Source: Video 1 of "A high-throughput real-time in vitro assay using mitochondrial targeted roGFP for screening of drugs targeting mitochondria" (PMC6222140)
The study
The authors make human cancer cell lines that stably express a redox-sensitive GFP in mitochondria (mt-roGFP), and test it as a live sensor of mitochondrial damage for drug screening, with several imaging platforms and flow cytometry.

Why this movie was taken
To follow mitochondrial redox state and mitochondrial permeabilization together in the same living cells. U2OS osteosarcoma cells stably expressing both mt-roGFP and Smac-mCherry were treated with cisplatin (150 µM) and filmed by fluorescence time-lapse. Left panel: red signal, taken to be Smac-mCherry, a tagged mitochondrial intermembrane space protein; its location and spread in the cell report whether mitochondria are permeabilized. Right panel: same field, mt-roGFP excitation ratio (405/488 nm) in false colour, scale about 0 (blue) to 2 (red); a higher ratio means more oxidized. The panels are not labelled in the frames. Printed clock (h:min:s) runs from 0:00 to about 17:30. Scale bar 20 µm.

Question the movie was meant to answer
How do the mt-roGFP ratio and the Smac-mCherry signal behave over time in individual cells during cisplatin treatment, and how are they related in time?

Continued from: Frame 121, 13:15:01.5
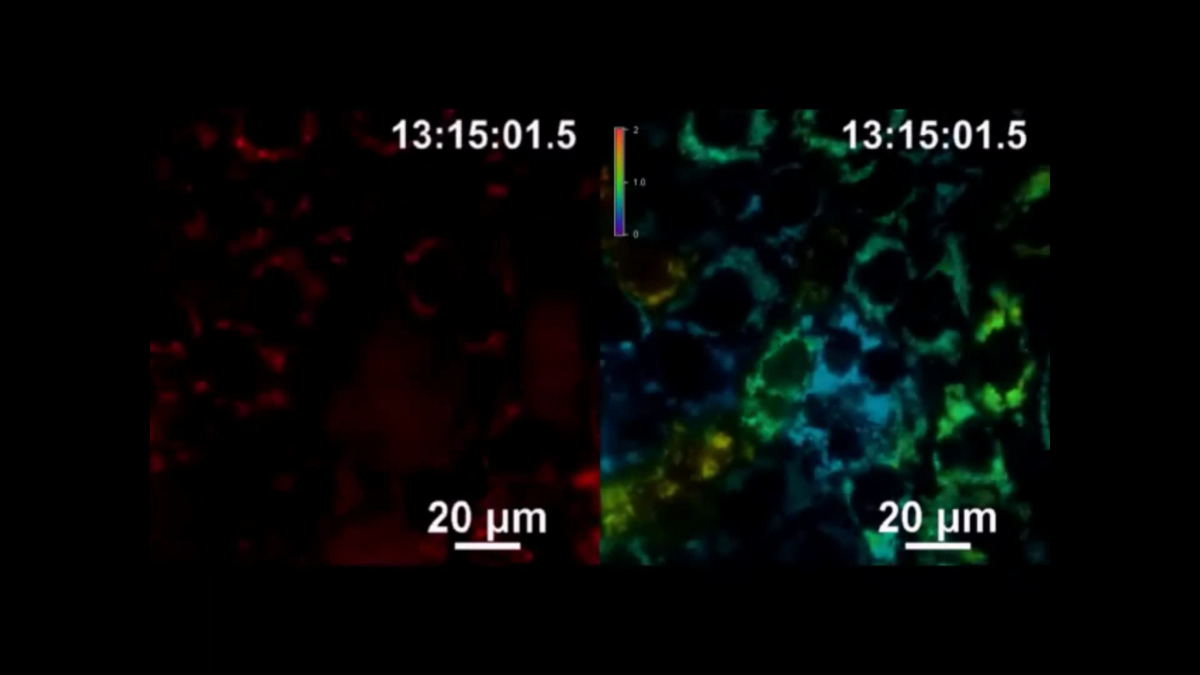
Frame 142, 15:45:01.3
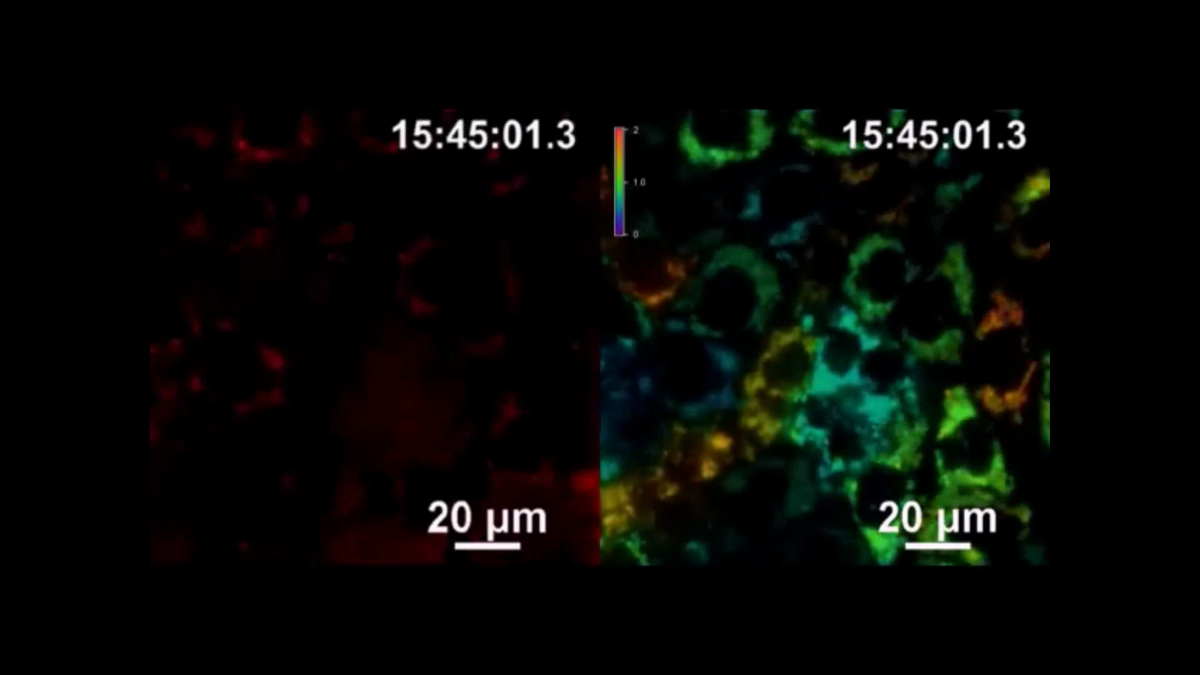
The right-edge cell now enters a faster, terminal phase: its Smac-mCherry haze weakens by 14:15 and is gone by 14:30, while its mt-roGFP ratio jumps clearly past mid-scale and keeps rising to about 1.7 by 15:30. The mt-roGFP stays in clumps beside the nucleus, so the soluble protein has vanished while the matrix probe remains. Plasma membrane rupture would explain both, by letting Smac out and ending NADPH supply; with no membrane dye, that is a guess. The upper-middle cells that lost their haze by 13:15 make the same climb, from about 0.7 to 1.6. The cell left of centre passes mid-scale. The central cell, hazy since 12:45 and still holding that haze, oxidizes only gradually and is below mid-scale after three hours.

More cells probably release. Smac patches in the upper-right cell vanish between 13:00 and 13:30, leaving a faint haze by 14:30. Diffuse Smac also fills the cell below the lower-right one by 14:45. The lower-right cell itself, oxidized earliest, keeps compact Smac strands beside its nucleus, yet its ratio reaches mid-scale. The cell above and left of the central one loses its strands between 14:45 and 15:00. Its neighbour below keeps bright Smac patches and the most reduced matrix in view. Smac retention thus does not prevent slow oxidation to mid-scale, whereas the steepest rises come with loss of released Smac.

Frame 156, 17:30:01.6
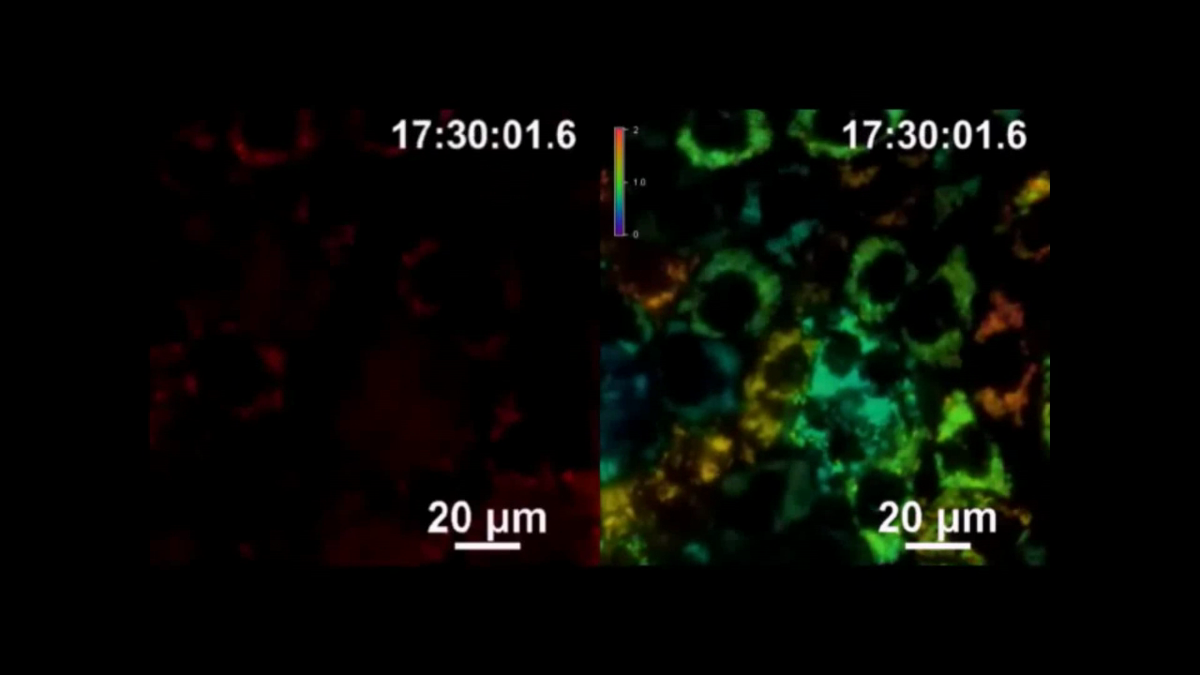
The central cell keeps oxidizing slowly nearly five hours after releasing Smac: its mt-roGFP ratio climbs without a jump to about 0.75, still below mid-scale, while its Smac-mCherry haze weakens by only about a quarter. Matrix reduction therefore fails gradually here, probably as NADPH and glutathione run down in a cell that has not yet lost its soluble contents.

The cell to its upper left, which lost its Smac strands by 15:00, shows a faint haze by 17:15 that strengthens by 17:30 across its still-dark nuclear area. This supports the release I suspected, and its ratio rises modestly. Its neighbour below keeps Smac patches and the most reduced matrix, though that too drifts up, to about 0.7. The right-edge cell stays near its high ratio, about 1.75, as if its probe is almost fully oxidized.

The lower-right cell and several upper cells still hold compact Smac strands yet now read about 0.9 to 1.05, above the central cell, which released hours ago. A mid-scale ratio therefore does not identify permeabilization. The highest ratios, about 1.4 to 1.9, belong to cells that released Smac and then lost all or nearly all of it, so strong oxidation marks the end of the sequence better than its start.

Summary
Mitochondria in these U2OS cells oxidize in steps under cisplatin, and individual cells lose the outer-membrane barrier along the way. At 0:00 the matrix is reduced and Smac-mCherry lies in perinuclear patches. Most cells become mildly oxidized within the first 30 minutes, then stay almost level to about 5:00, so glutathione- and NADPH-dependent reduction probably nearly keeps pace with damage. From about 5:15 individual cells switch Smac from strands to diffuse haze, often within one or two 15-minute intervals, as expected from BAX/BAK pores. A cell at the upper-left edge goes first (5:15–5:30), then two left-hand cells (7:00–7:15), their neighbours (8:30–9:00), the cell left of centre (9:30), the right-edge cell (10:45), an upper-middle cell (11:30), the central cell (12:30–12:45) and, probably, an upper-right cell and one at the lower right (after 13:15). Further oxidation follows release. Hours later many releasers also lose the haze itself, and these reach the highest ratios. Cells that still keep Smac patches at 17:30 have drifted to about 0.7–1.05 on the 0–2 scale.

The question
The movie answers this partly. Mild oxidation precedes detectable release (1:45), and no sharp ratio rise announces it: when the first cell releases by 5:45, the rest of the field is almost flat. Smac then spreads abruptly, and stronger oxidation follows after a lag of less than an hour (lower-left and right-edge cells) to two hours or more (left of centre). By 9:00 the early releasers stand out from cells that keep Smac. But release alone does not set the ratio: at 13:15 the central cell has diffuse Smac and a reduced matrix, and at 17:30 it is still below several cells that retain Smac. The relation is an order with variable lags, not a threshold, on top of a slower oxidation shared by all cells. That shared rise could reflect cisplatin or repeated illumination. In the same study's EGCG and staurosporine recordings most mt-roGFP cells keep a low ratio at 15 hours, so imaging alone need not cause it, but exposures may differ. Without an untreated control, causation is not proven.

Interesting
First, early oxidation does not set release order: the lower-right cell, oxidized earliest, still holds compact Smac strands at 17:30. BCL-2-family balance may set timing separately from redox state. I am fairly sure of the observation, less of the cause. BH3 profiling or MCL-1/BCL-XL inhibitors, with single-cell tracking, could test it.

Second, released Smac later disappears, and this recurs: in the lower-left cell (9:15–9:45), the clump above it (10:15–10:45), the cell left of centre (13:00–13:15) and the right-edge cell (14:15–14:30). Retained Smac patches dim only slightly over these hours, which argues against bleaching. The ratio climbs around the loss, sometimes beginning before it, and in the right-edge cell jumps with it. Plasma membrane rupture is the likeliest guess, proteasomal degradation an alternative. Propidium iodide and a proteasome inhibitor would separate these.

Third, the central cell has several dark nuclear areas that share one Smac haze and a similar, slowly rising ratio. It may be a multinucleate cell with a larger reductant reserve, or a tight cluster. I am unsure; membrane and DNA dyes, with glutathione measurement or depletion, could decide.

